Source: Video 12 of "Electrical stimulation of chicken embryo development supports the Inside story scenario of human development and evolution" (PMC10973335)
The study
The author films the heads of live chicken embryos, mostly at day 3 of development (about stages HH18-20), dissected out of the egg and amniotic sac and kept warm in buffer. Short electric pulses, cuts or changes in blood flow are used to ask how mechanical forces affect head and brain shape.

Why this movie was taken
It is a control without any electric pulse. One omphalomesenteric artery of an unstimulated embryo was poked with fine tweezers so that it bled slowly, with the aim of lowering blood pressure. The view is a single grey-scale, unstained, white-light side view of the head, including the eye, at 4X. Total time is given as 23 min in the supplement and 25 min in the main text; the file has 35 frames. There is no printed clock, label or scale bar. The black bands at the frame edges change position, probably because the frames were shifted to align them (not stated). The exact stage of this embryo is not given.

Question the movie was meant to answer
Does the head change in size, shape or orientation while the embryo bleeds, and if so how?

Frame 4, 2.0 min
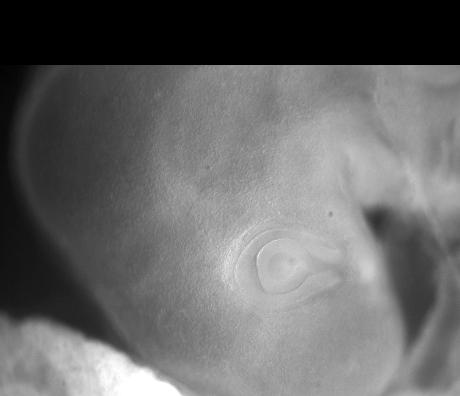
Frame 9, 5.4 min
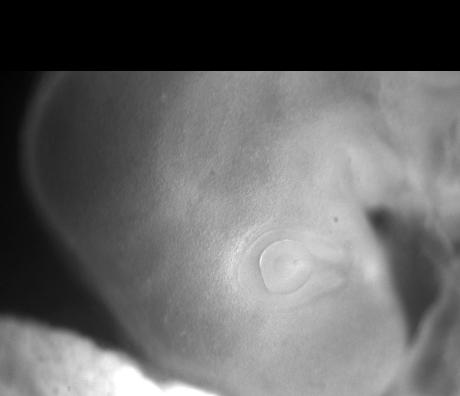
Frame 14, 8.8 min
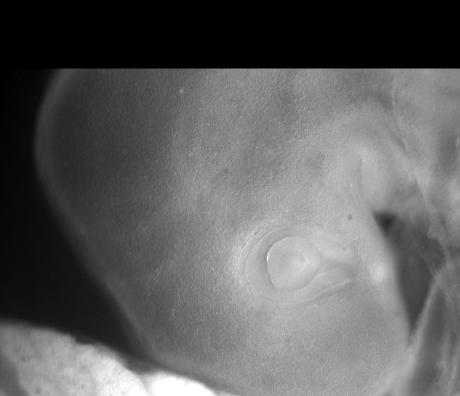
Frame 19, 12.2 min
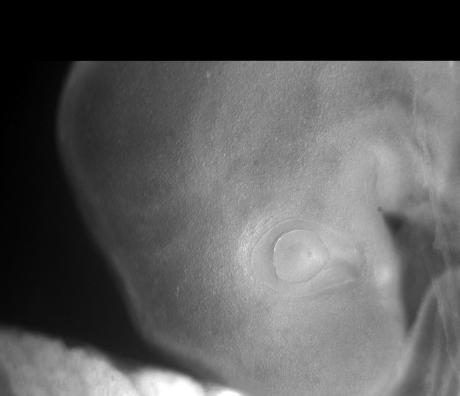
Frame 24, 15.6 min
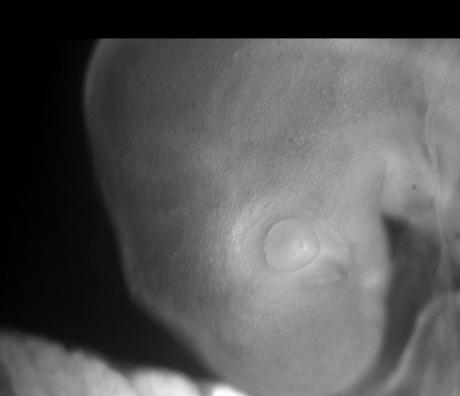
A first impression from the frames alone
Narrowing and turning are separate in time before they become coupled. Seen: between 1.4 and 5.4 min the dorsal outline retreats by about 3 percent with less than a degree of turning. From about 7 to 12 min the head turns by several degrees while the outline, allowing for rotation, keeps its distance from the lens. Only after about 14 min do shrinkage and turning speed up together. Inference: this order fits a single cause poorly. An early fast loss of vascular or mesenchymal volume could be followed by slow loss of whatever holds the flexure, and then by constriction of the brain wall. The summary stresses the late coupling; the early uncoupled phases may say more about mechanism.

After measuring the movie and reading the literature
Bleeding embryo's head narrows before it turns
In one bleeding chick embryo the head surface was already shrinking several minutes before the head began its steady backward turn, and it kept shrinking during the turn, so the two movements overlap rather than alternate.

A chick embryo was made to bleed from one omphalomesenteric artery and its head was filmed. The first reader proposed three phases: narrowing alone, turning alone, then both. Only one bled embryo is published as a movie; pressure and vessel width were not recorded, so cause is untested.

I tracked skin texture, which separates shrinkage from rotation independently of the outline and recovers known synthetic warps. Narrowing first is real but smaller than stated. Over frames 4-11 skin scale falls 1.9% with a net turn of about -0.1°; the dorsal outline retreats 1.3-2.5% over frames 3-9, depending on edge definition. Focus does not explain it: refocusing at frame 13 brings no rebound. Roll may account for part of frames 3-8, where strain is nearly uniaxial, but not for frames 8-12, where it is near isotropic. Shrinkage is strongest behind the eye and close to zero around the eye.

The second phase is half right. Turning starts at frames 11-13 and holds near 1.25° per frame. The outline nearly stops, as the reader saw, but the skin keeps shrinking at its earlier rate. What changes is the onset of turning, not an end of narrowing. From frame 19 both accelerate. The jump at frames 24-25 was excluded.

None of five other movies shows three phases. One, Video 11, with a weakening heart, shows a clear lag, and a final 17° of turn with no net skin shrinkage. Video 18 shows a brief lead; unbled Video 19 begins with 1.2% shrinkage and no net turn, though after a counter-turn. Videos 8 and 9 show no lag, and late in Video 9 turning continues while the skin re-expands. The order is therefore not shown to be specific to bleeding.

The simplest inference is continuous shrinkage plus a turn that waits for release or a threshold. Yolk abuts the head until about frame 12 and a gap is visible soon after (by eye), but Video 11 has no yolk beneath the head. The mandible and heart area turn as well, so part of the rotation is not brain flexure.

The paper reports both movements in five of five bled embryos and separates them in space in Fig. 6E; I found no time order. Its simulated angle-diameter line is straight. Images of Figs. 4, 8 and the supplementary figures were not viewed. Searches found no report of this timing. It is a modest lead; tracking the author's four other bled embryos would test it.

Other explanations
1. Three successive causes (first reader), about 10%. For: outline and skin decouple in the middle phase, and shrinkage differs by region. Against: skin shrinkage is continuous; 0 of 5 movies show three phases. Vessel emptying untested.
2. Roll, handling and settling explain most of the early narrowing, about 25%. For: near-uniaxial strain in frames 3-8; settling turn in frames 2-4; unbled Video 19 also starts with 1.2% shrinkage and no net turn. Against: isotropic strain in frames 8-12 with almost no turn; no rebound on refocus.
3. Nonlinear bending intrinsic to the brain tube, about 20%. For: lag in Video 11, no yolk present. Against: no lag in Videos 8 and 9; the paper's own model gives a straight angle-diameter line.
The middle-phase outline plateau may itself be roll showing another profile; undecided.

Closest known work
PMC10973335 (source, opened): nearest. Same movie; shrinkage and retrograde rotation reported and separated in space; what is left as new is only their order in time, in one bled embryo. PMC7618325 (opened at passages): lowering lumen pressure by about 140 Pa deflates and collapses the chick embryo brain (HH16 example); pressure by needle, no head turning in the passages read. PMC10586597 (abstract only): in 3-day chick embryos flow continues about 50 min after the heart stops; no head shape. PMC2866318 (abstract only): vitelline artery ligation as ischaemia assay; no head shape. Six searches found no shrink-then-turn timing.

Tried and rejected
First outline detector jumped between eye rim and head edge; replaced in a check with two edge definitions. Front outline directions (176-184°) remained unstable in frames 9-15 and are not relied on. Yolk as a fixed-scale reference failed: it contracts and rotates itself. Focus-driven magnification rejected. Tracking of Videos 8 and 9 returned nothing at first and was rerun on a coarser grid. In Video 9, retrograde turning continued by 1.65° while the skin re-expanded by 0.9% (frames 52-64), which counts against shrinkage driving the turn. Corrected on rereading: gradient-edge outline loss for frames 3-9 is 1.3%, not 1.6%; Videos 18 and 19 are weak or ambiguous, not plainly free of a lag. Not done: vessel width, measured gap, roll test in Video 11.

